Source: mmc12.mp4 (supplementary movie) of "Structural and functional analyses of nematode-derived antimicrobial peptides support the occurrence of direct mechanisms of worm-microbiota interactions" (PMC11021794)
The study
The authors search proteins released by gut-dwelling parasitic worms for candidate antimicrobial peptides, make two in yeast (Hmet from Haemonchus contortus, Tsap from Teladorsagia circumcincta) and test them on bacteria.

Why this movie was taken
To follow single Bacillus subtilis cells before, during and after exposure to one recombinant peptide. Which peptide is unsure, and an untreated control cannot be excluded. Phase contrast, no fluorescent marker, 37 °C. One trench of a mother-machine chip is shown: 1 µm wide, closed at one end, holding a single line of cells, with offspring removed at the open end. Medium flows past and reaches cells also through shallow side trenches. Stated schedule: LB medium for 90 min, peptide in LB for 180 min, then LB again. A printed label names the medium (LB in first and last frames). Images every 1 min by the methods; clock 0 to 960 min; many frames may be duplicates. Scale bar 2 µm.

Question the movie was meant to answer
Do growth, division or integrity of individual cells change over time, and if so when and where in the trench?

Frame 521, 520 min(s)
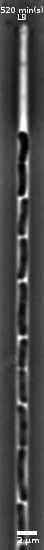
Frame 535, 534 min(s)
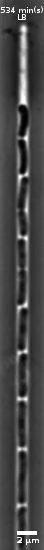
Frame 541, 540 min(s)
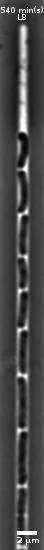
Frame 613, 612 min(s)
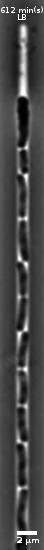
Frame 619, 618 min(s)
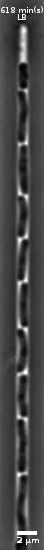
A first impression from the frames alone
A second stall-and-loss cluster in LB, hours after the peptide, echoes the first. Seen: more than 3.5 h after the label returned to LB, the innermost branch stalls, partly regrows, swells and loses cells at 606-608, 612-614 and 624-626 min, while cells just outward keep doubling in about 20 min. As in the AMP cluster, failure is confined to the inner end and follows growth arrest. Before the second cluster the file had faced a pocket of residue left by dead cells. Inference: stalling may be an intrinsic or position-linked event rather than a direct peptide effect. Remains could instead store peptide, autolysins or phage and dose the nearest cells later. Binding of antimicrobial peptides by dead bacteria is known elsewhere, but it is not shown here.

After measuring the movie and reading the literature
One stalled, swollen lineage lost late in LB
About five and a half hours after the worm peptide was washed out, three parts of one slow, swollen family of bacteria at the inner end of the row disappeared within twenty minutes while the sister family survived, and the movies cannot show whether peptide, confinement or chance was the cause.

What cannot be tested comes first: there is no untreated movie, no labelled peptide and no lysis marker, so the cause stays open.

What is seen is one event. Between 480 and 640 min the innermost bacterium's growth falls from about 0.04 to 0.013-0.022/min, and the next occupants of the end return to 0.034. Cells 11-18 um outward hold 0.029-0.038, but cells 5-11 um outward also slow after 580, so the claim that those just outward were untouched is too strong.

Following divisions changes the count. The innermost cell divides at about 516-520 min into A and B. A doubles in about 45 min, bulges and splits. Half of one daughter vanishes at 606-608, the fat daughter at 612-614, the remaining stub at 624-626. Three of three losses are one family. The adjacent sister B stalled and bulged too, but its line refilled the end. Loss is supported by hand-matched lengths of the outer cells; an automatic match that ignores divisions did not settle it. Lysis itself is inferred.

It is a poor echo of the peptide-period cluster, in which every measured zone slowed and the failing cells turned pale. Swelling is no sure sign: of three swollen episodes in two movies, only this one ended in loss. Arrest is the better sign: four of four inner arrests that I could follow ended in loss, three with paling. Three of those began during or soon after peptide, which keeps a peptide effect alive; family A did so after about 160 min of normal growth.

The other movie gives one inner arrest and loss in LB, gone by 344 min, pale and not swollen. Gaps there at 610-616 min, which I first took for losses, are slides of the whole file with no cell missing. Both files slide around that time, but the overall coincidence of slides is not significant (P=0.14), and a weak background correlation disappears once slides are excluded.

A carcass reservoir is weakly supported: the residue also faced healthy growth, and B survived beside it. Confinement fits the pinned, bulging cell and is known in E. coli (PMC5938360), but there was open space ahead, B's fat daughter kept its shape downstream, and slides occur without loss.

The paper stops its growth plot at 450 min, finds lysis in PBS lanes too, puts peptide inhibition near the open end, and does not report this event. Scoring losses by lineage in PBS trenches beyond 450 min would decide.

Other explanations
1. Delayed peptide effect on this lineage (about 15%). For: treated lane; 3 of the 4 arrests began during or soon after AMP. Against: for A, inner growth was 0.033-0.042/min for about 160 min (320-480) before the stall.
2. Carcass reservoir of peptide, autolysin or phage (about 10%). For: residue in the pocket, nearest cells fail. Against: residue also faced the file during normal growth (320-470), specks persist near the end after recovery (frames supplied with the task), B survived; in E. coli/LL37 the retained peptide is modelled as not re-used (PMC6298785).
3. Shared flow or handling disturbance (about 10%). For: both files slide at 602-634; 15 of 23 mmc13 slides fall within 6 min of a main slide, though circular-shift P=0.14; zero-lag background correlation between movies is 0.18 and above all shifts tested. Against: that correlation vanishes (-0.05) when slide frames are left out; mmc13 lost no cell in its slides at 610-616; the stall began 100 min earlier (all). That the movies share a run is unknown.
4. Nutrient shortage at the blind end (about 5%). Against: cells sitting farther in grew at 0.034/min from 640.
5. Misread loss: slide, or cell leaving focus or trench (about 5%). Against: matched lengths of outer cells. Not strictly excluded, since I had misread 3 mmc13 slides as losses before this check.
Unlisted causes: about 5%.

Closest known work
Nearest opened: PMC5938360. E. coli in long dead-end channels: pressure slows cells, gives pear shapes and broadening instead of elongation, until release. Same: slow, bulging cells in a long single file. Differs: other species, shape recovers on release, channels filled with cells; no loss cluster in the passages read. Left as new: only one B. subtilis family whose slow, swollen state is followed by loss within 20 min while the sister line survives.
PMC6298785 (opened): dying E. coli absorb and retain LL37 and spare neighbours; no later dosing of neighbours.
PMC11021794 (source, opened): lysis also in PBS lanes.
Abstract only: PMC6137065, damage inherited with old poles; PMC13270295, wall teichoic acid loss gives pores and amorphous growth in B. subtilis.

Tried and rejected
My first version counted mmc13 inner losses at 610-612 and 614-616: wrong, cell lengths match with none lost (0.039 and 0.030 mean log mismatch, against 0.077 and 0.484 for one lost). It also gave the between-movie background correlation at zero lag as near zero: it is 0.18, lost when slide frames are excluded. Cross-correlation made a false stall in mmc13 at 360-440 (0.014/min); septum lengths give 0.040, so inner rates now rest on septa. 'Echo of the AMP cluster' as one phenotype: rejected. 'Three independent losses': rejected by lineage. Wide-search displacement aliased outward and was dropped. Automatic loss matching fails where cells divide. Literature searches found no direct match for spontaneous loss in B. subtilis mother machines.

